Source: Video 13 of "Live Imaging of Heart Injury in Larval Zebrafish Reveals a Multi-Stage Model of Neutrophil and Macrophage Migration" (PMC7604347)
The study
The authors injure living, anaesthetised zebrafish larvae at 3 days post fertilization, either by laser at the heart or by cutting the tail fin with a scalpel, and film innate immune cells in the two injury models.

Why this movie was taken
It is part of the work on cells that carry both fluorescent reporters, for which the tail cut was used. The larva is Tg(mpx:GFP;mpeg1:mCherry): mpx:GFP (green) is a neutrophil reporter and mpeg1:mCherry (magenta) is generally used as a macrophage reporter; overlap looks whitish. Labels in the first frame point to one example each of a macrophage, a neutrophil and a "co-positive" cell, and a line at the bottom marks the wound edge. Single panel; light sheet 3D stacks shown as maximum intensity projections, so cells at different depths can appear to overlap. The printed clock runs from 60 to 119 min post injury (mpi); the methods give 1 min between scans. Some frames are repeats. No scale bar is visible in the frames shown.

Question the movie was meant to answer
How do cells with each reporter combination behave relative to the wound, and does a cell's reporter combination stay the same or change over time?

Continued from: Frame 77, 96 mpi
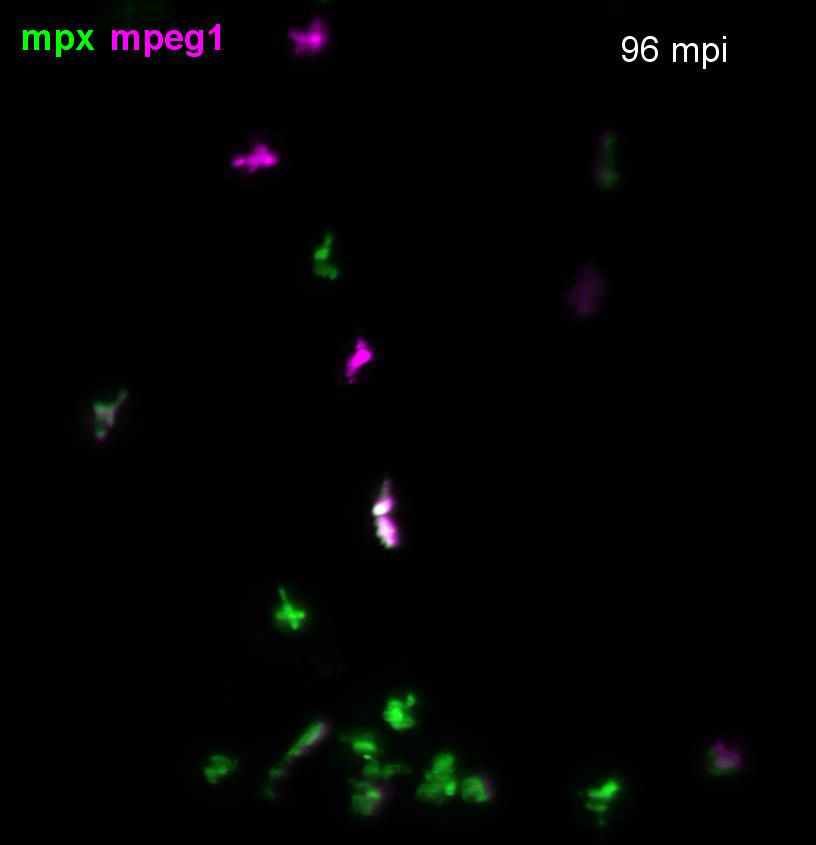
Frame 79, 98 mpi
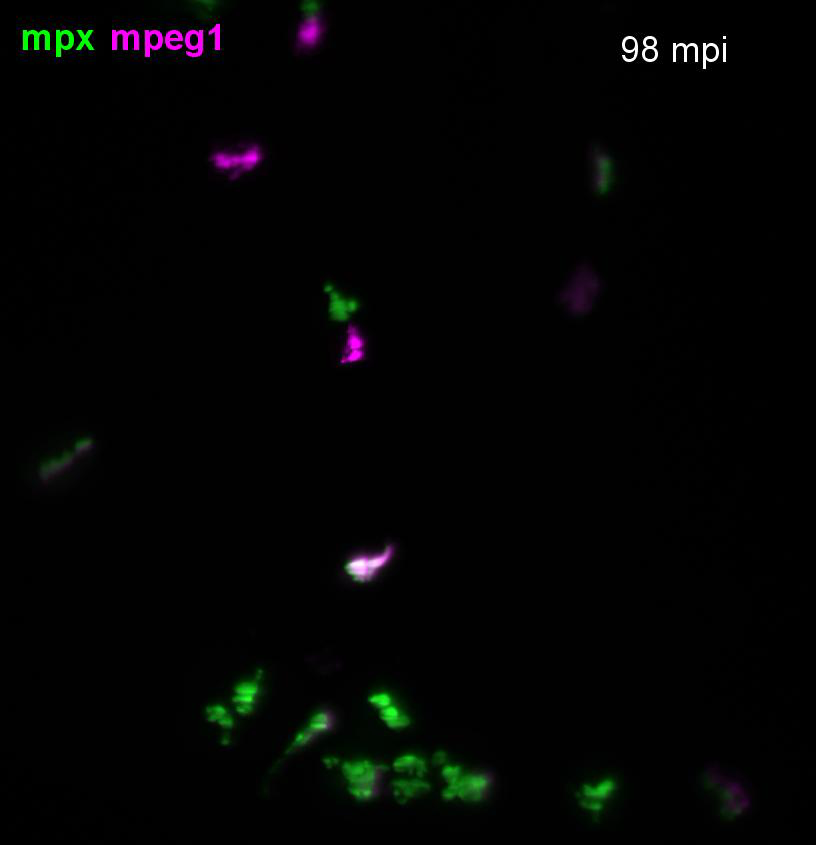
Neutrophil traffic now runs both ways beside the wound. The leading GFP-only neutrophil keeps its fast woundward run, while a GFP cell leaves the edge and crawls back to meet it, so they nearly touch by 98 mpi. The outward move could be early reverse migration or attraction to the newcomer. The fringed spindle does not back this up: its front hardly advances while its wound-side rear thins into a long tail, so it is mostly repolarising.

The bright co-positive cell bends into an elbow, then turns obliquely woundward with a tail behind, more slowly than the leading neutrophil. The dim co-positive cell stretches and speeds up, slanting woundward. The edge co-positive cell draws closer to the wound as both signals fade together, more likely a depth change than promoter switching.

The following neutrophil reaches the compact mpeg1 cell, which shifts only slightly; no label transfer is visible. New GFP signal appears in the deepest tissue, some against the mpeg1 cell there, probably contact or stacking.

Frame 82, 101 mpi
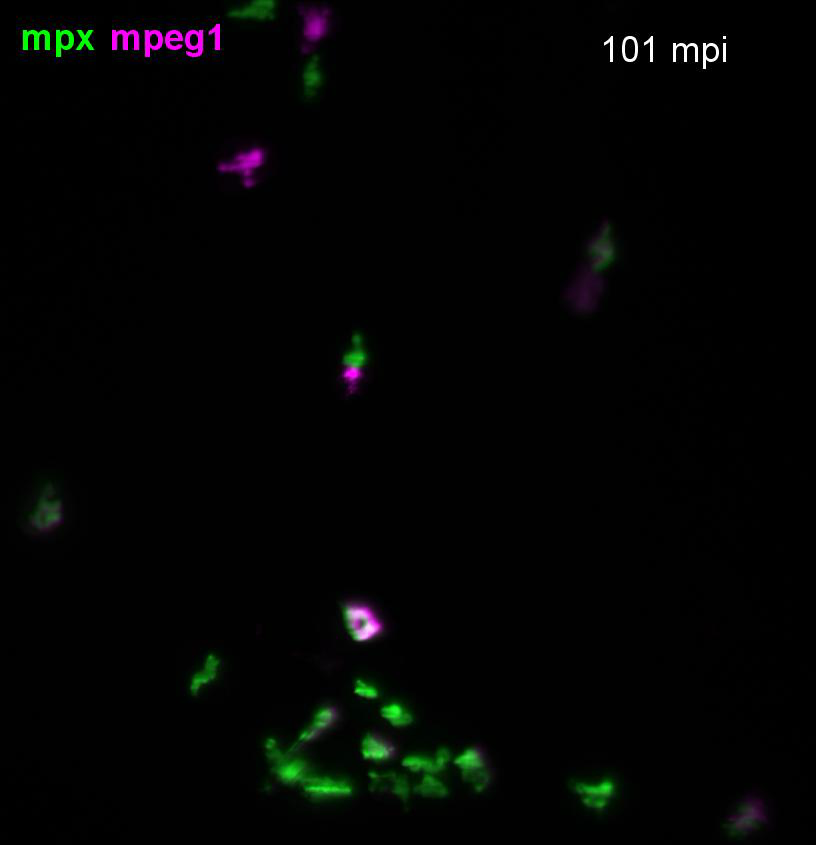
Neutrophils pass one another in both directions beside the wound. The incoming GFP-only cell joins the edge group by 100 mpi, while the one it met keeps crawling away, so attraction to the newcomer no longer explains this retreat well. Early reverse migration fits better, though three minutes cannot exclude patrolling. A fringed GFP cell also pulls back from the edge cluster, while its GFP-only neighbour flattens along the edge.

The bright co-positive cell continues woundward, rounding up, bending into two lobes, then forming a ring by 101 mpi. Because the ring appears within a minute, curled lobes around a gap are more likely than a large vacuole; both reporters fill it.

Farther back, the compact mpeg1 cell moves woundward with the neutrophil close behind. Contact may be promoting this, but a shared cue is possible. In the deepest tissue, a GFP cell slides past an mpeg1 cell and emerges GFP-only, confirming contact or stacking. The faint fringed cell runs woundward to abut another mpeg1 cell. No cell clearly switches reporters.

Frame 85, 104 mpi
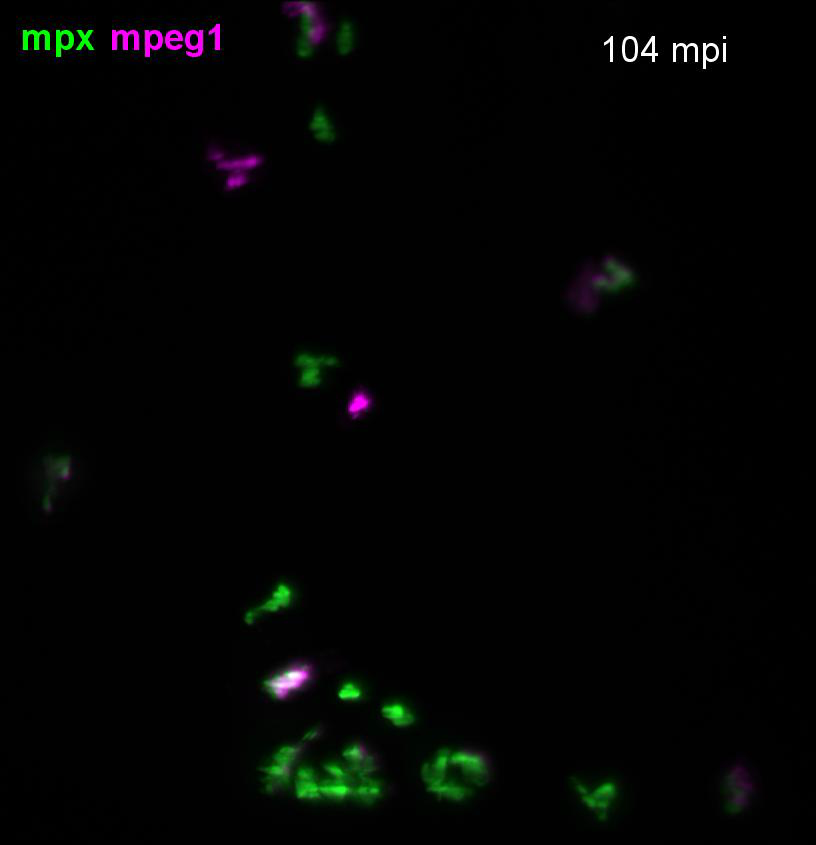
Opposing traffic near the wound is now clearer, as a GFP-only neutrophil and the bright double-reporter cell pass in opposite directions, each keeping its own reporters. The neutrophil keeps retreating, with a thin wound-side rear by 104 mpi. This sustained movement strengthens the case for early reverse migration, although a wider patrol remains possible. The double-reporter cell's ring opens at 102 mpi, confirming curled lobes; it splays, then pulls into one body and lunges obliquely woundward by 104 mpi.

The elongated fringed GFP cell reverses. Its bulk returns to the edge, leaving a thin process pointing outward, so it was probably repolarising along its tail, not departing. The dim co-positive cell also shifts slightly away from the wound, trailing a tail.

Deeper, the neutrophil turns aside and parts from the compact mpeg1 cell with no visible label transfer. The mpeg1 cell still creeps woundward, so a shared cue now looks likelier than contact. The faint fringed cell curls beside its mpeg1 neighbour. No reporter combination clearly changes.

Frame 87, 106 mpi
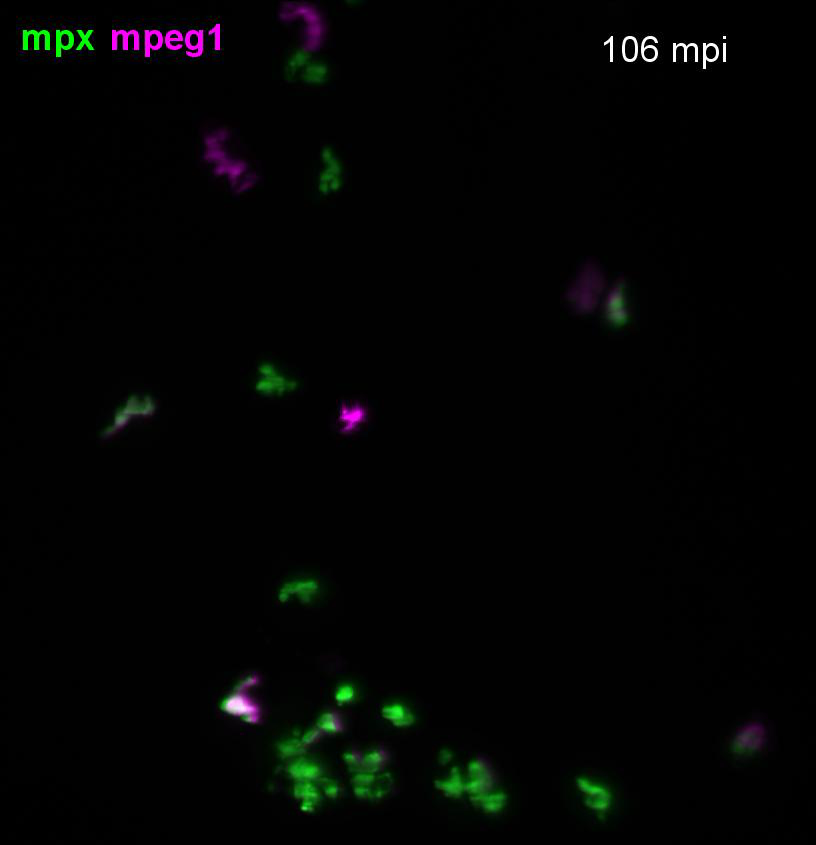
Double-reporter cells are now crawling away from the wound as well as toward it, so carrying both reporters does not set direction. The dim co-positive cell makes its fastest retreat yet, running sideways and away with a thin rear behind it. The one at the edge also backs off, both signals intact. The bright co-positive cell instead turns nearly parallel to the wound, its two rear arms probably old protrusions still retracting.

The retreating GFP-only neutrophil slows, draws in its tail and spreads sideways, so early reverse migration is again hard to tell from patrolling. The fringed spindle's bulk flows out again along its outward process while its base stays at the edge, so the cell is shuttling back and forth along one line.

The faint fringed cell leaves its mpeg1 neighbour and moves woundward, still double-labelled, while the neighbour stays mCherry-only, arguing against engulfment. A GFP ring at the edge opens into two groups, so it was probably adjoining cells. Deeper neutrophils still advance.

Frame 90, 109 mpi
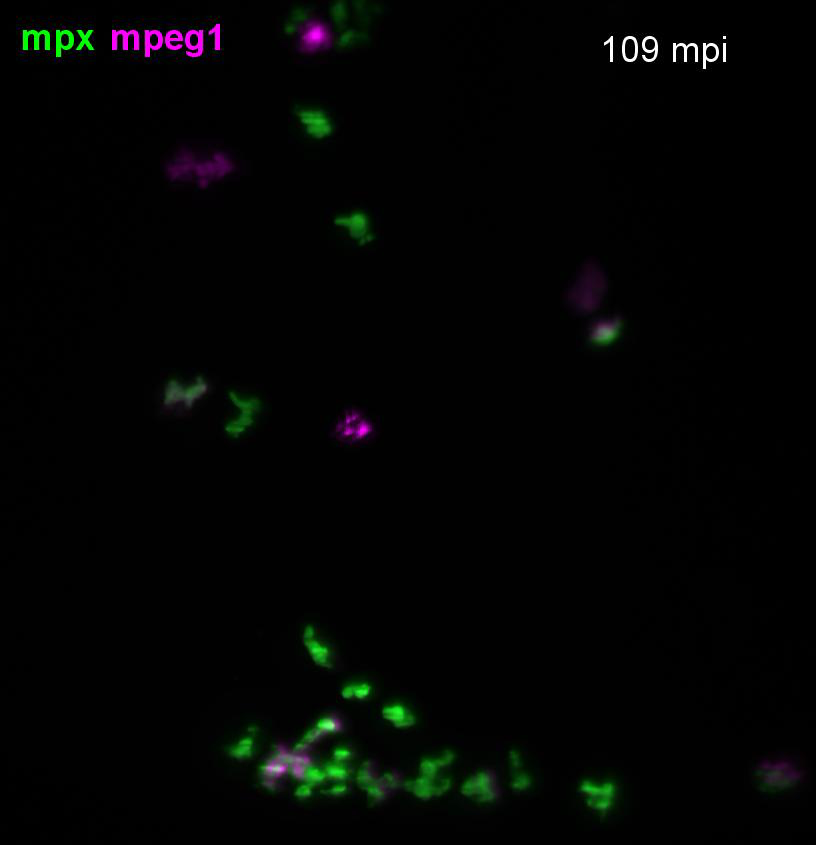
The bright co-positive cell now reaches the wound, joining the edge neutrophils by 108 mpi and spreading into lobes that still carry both reporters. A GFP-only cell passes it in the opposite direction and ends beside it without visible mCherry, so this contact shows no label exchange.

The retreating GFP-only neutrophil turns back: it compacts at 107 mpi, elongates, then runs woundward. Its outward trip was therefore local patrolling, not the early reverse migration I favoured. The fringed rod also stalls, its body held out while its tail remains at the cluster. The edge co-positive cell ends its retreat too, but comes only part of the way back and slides along the fin.

The dim co-positive cell runs sideways to meet a GFP-only cell, then eases back as that cell turns woundward; both keep their reporters. Deeper neutrophils advance and more appear around the deepest mpeg1 cell, whose crescent contracts into a compact body. Its brighter mCherry probably reflects this rounding, not new expression. The compact mpeg1 cell barely moves, but its signal breaks into spots, perhaps between vacuoles or short processes.

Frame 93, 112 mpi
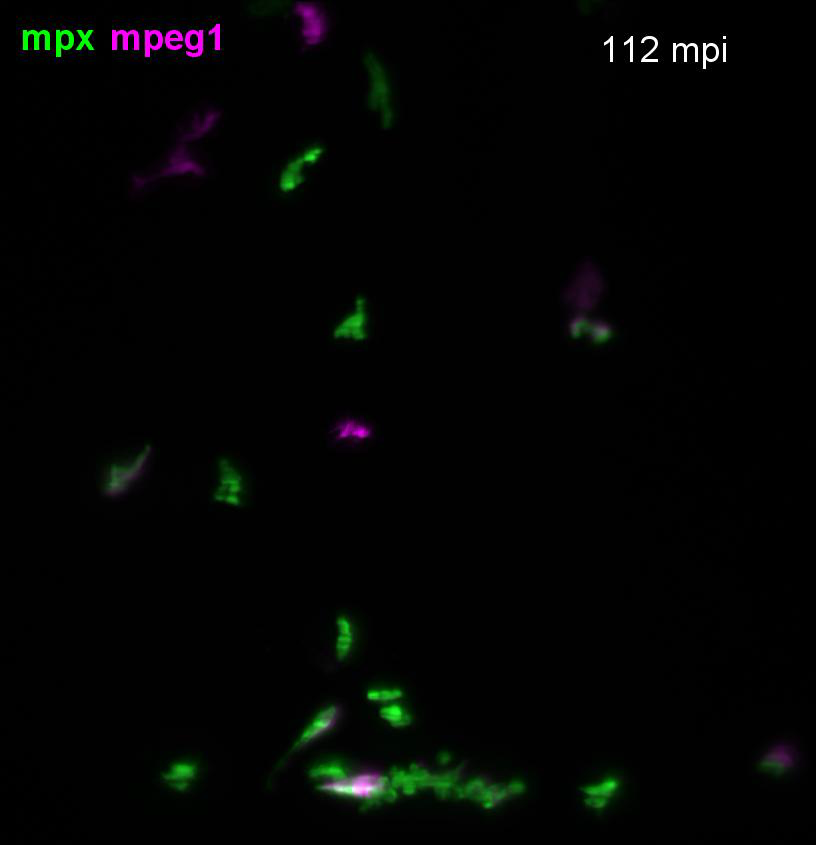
The double-reporter cell that reached the wound keeps moving after arrival: it draws in its lobes and slides along the cut edge as a flattened spindle. Its GFP and mCherry both look stronger from 111 mpi and their ratio does not rise, so compaction and crowding, not new expression or an added mpeg1 cell, explain the brighter signal. Beside it, the fringed rod briefly shortens, then stretches out again. Its front gains little, but its body now clears the cluster with a thin tail toward the wound, so the stall was temporary.

The dim co-positive cell turns back woundward on a slant, trailing a process, and its GFP-only neighbour advances too. A deeper neutrophil makes the fastest run, elongating before gathering itself up, while another streams away from the deepest mpeg1 cell without visible mCherry.

Edge neutrophils pack into a nearly continuous band, though one crawls off along the wound. The compact mpeg1 cell stays put and its spots merge, favouring shape change over stable vacuoles; a distant one extends long arms without travelling. No reporter combination clearly changes.

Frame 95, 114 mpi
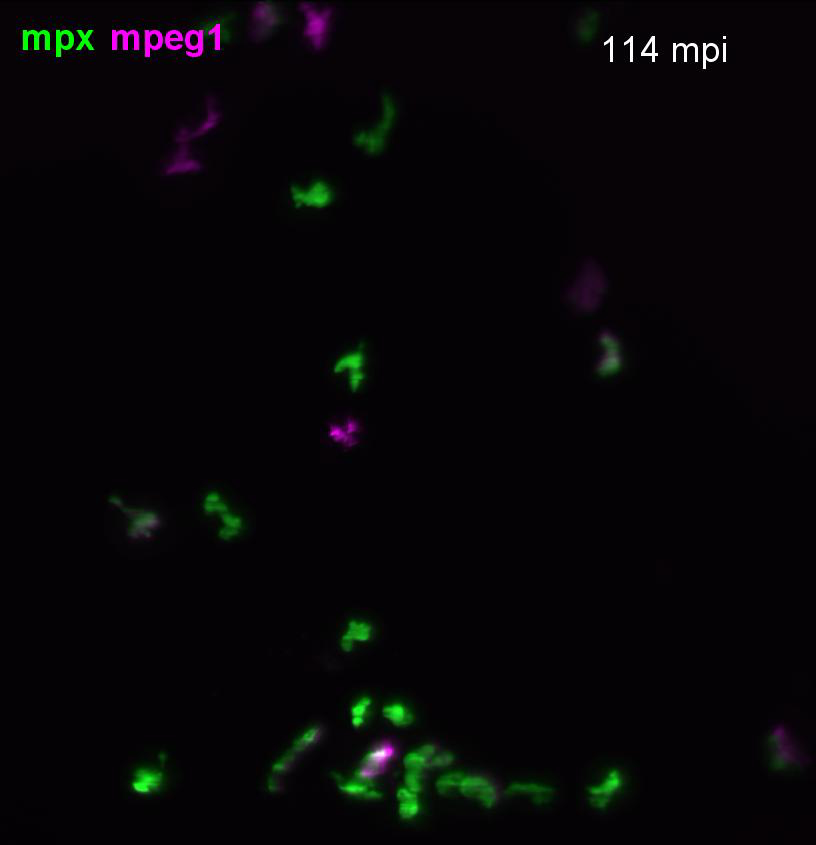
The double-reporter cell at the wound repolarises away from the cut. By 113 mpi its flattened spindle gathers into a round body set back from the edge, with a tail still toward the wound, and by 114 mpi the tail is drawn in. GFP and mCherry travel together through this change and, once the channel misalignment is allowed for, fill the same outline in about the proportion the cell had before arrival, as expected of one double-labelled cell. The fringed rod does the opposite: its front draws back and its bulk slides woundward, so it has not truly departed.

Recruitment continues behind them. Two GFP-only cells from the deepest tissue, another nearing the compact mpeg1 cell, and the dim co-positive cell with its neutrophil neighbour all move woundward. The faint fringed cell pulls away from its stationary mpeg1-only neighbour, both signals intact.

The edge band opens into separate lobed cells, confirming crowding, not fusion. A mixed GFP and mCherry signal enters from the deepest tissue, either another co-positive cell or an overlap. No cell clearly switches reporters.

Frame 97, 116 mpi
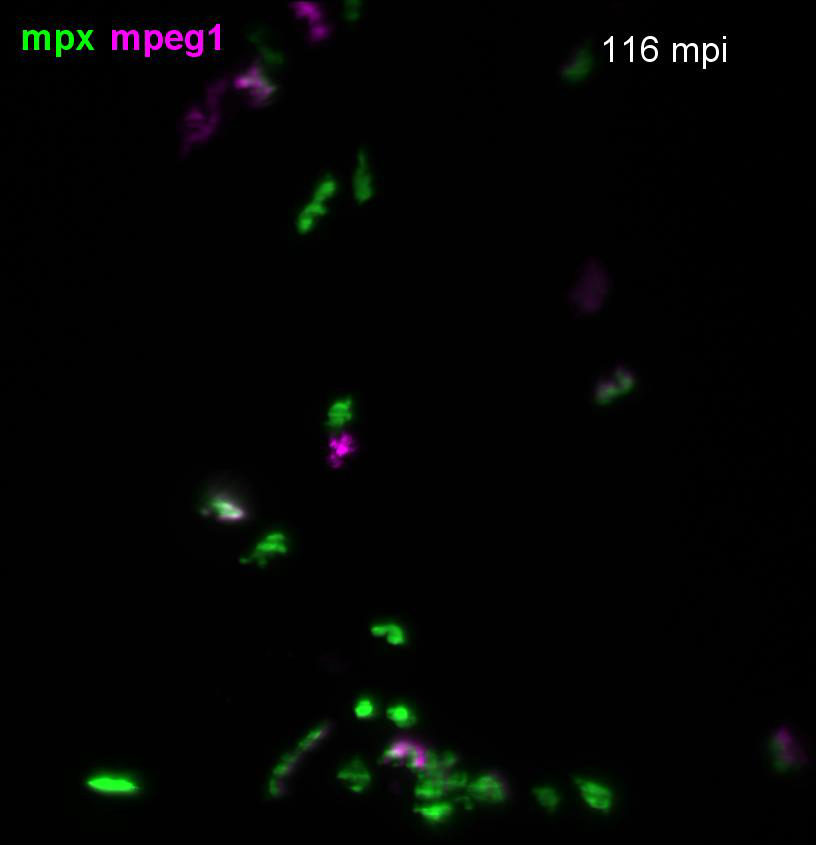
Neutrophils and double-reporter cells are still being recruited, but those near the wound now travel mostly along it. The dim co-positive cell makes a fast sideways run and closes in behind its GFP-only neighbour, which first heads woundward and then turns the same way. GFP and mCherry brighten together in the co-positive cell within a minute, so compaction or a depth change is likelier than new expression.

At the wound, the bright co-positive cell slides sideways and curls against the neutrophil cluster. Its mCherry seems to dominate one end, but that is the channel misalignment: with it allowed for, both reporters fill the whole curl in an unchanged proportion. The fringed rod draws its bulk woundward at 115 mpi, then re-extends, so it is oscillating in place. A GFP-only cell flattens into a bright spindle along the cut.

Deeper, a neutrophil closes on the compact mpeg1 cell, which again creeps woundward without visible GFP uptake. The mixed signal from the deepest tissue advances as a double-labelled body with a dimmer GFP-only part trailing it, probably a co-positive cell with a neutrophil close by. No cell clearly switches reporters.

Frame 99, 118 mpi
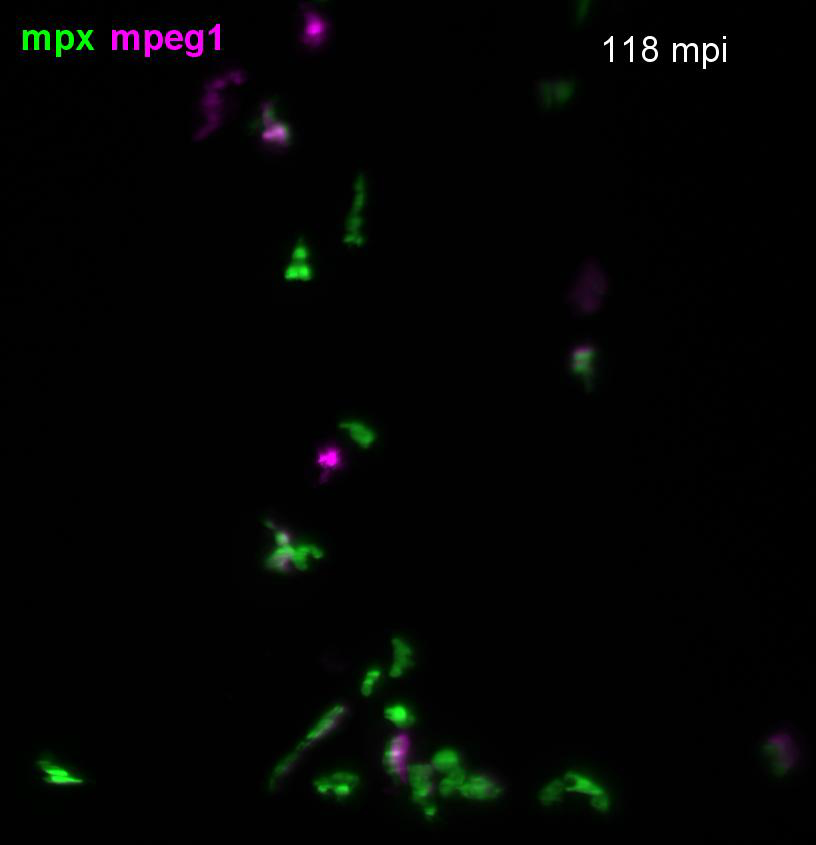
Double-reporter cells still take individual paths late in the second hour. The dim co-positive cell finishes its sideways run against its GFP-only neighbour, then turns woundward by 118 mpi, trailing a thin process. The two overlap, but the GFP-only part shows no obvious mCherry, so contact or stacking is likelier than uptake. The faint fringed cell instead reverses toward its stationary mpeg1-only neighbour, leaving a tail on the wound side.

At the wound, the bright co-positive cell stretches into the neutrophil cluster at 117 mpi, then draws out. The mCherry that appears along one flank is again channel misalignment; both reporters run the length of the cell, so one cell explains the signal without an attached macrophage. One GFP-only cell moves outward as another comes in, while the spindle slides along the cut away from the cluster.

Deeper neutrophils and the mixed-signal cell continue woundward. A neutrophil slips around the creeping compact mpeg1 cell without visible label transfer. No cell clearly switches reporters.

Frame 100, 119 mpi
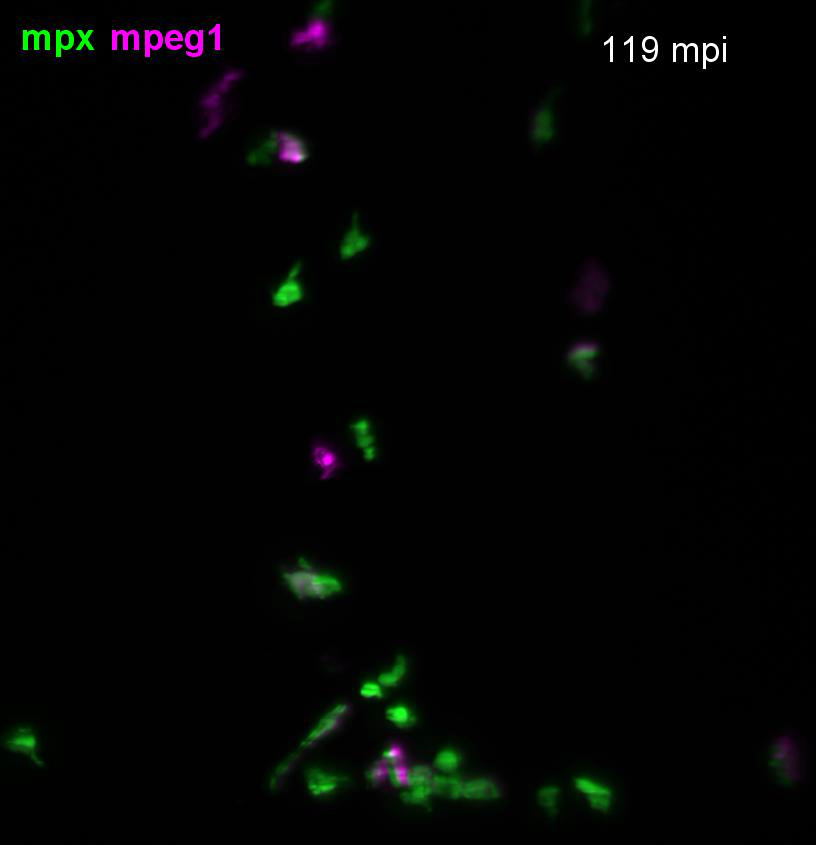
Neutrophils are still being recruited as the film ends, with no cell clearly switching reporters. Two deeper GFP-only cells each gather into a broad body with a thin rear trailing behind, the shape of cells crawling woundward. The dim co-positive cell draws in its process and advances alongside its GFP-only neighbour. They overlap, but the neighbour's flank stays mCherry-free, so uptake is not evident.

At the wound, the bright co-positive cell splays into lobes. Some look nearly mCherry-only, but with the channel misalignment allowed for every lobe carries both reporters, in the same proportion as at 60 mpi, so this cell reached the wound and stayed there over ten minutes without a change of identity. The deep mixed signal separates clearly into a double-labelled body and a dim GFP-only part, probably a co-positive cell with a neutrophil beside it.

The spindle on the cut leaves sideways and outward, and the arched GFP body parts in two. Overall, well-isolated co-positive cells kept both reporters and moved more like neutrophils than like the slower mpeg1-only cells.

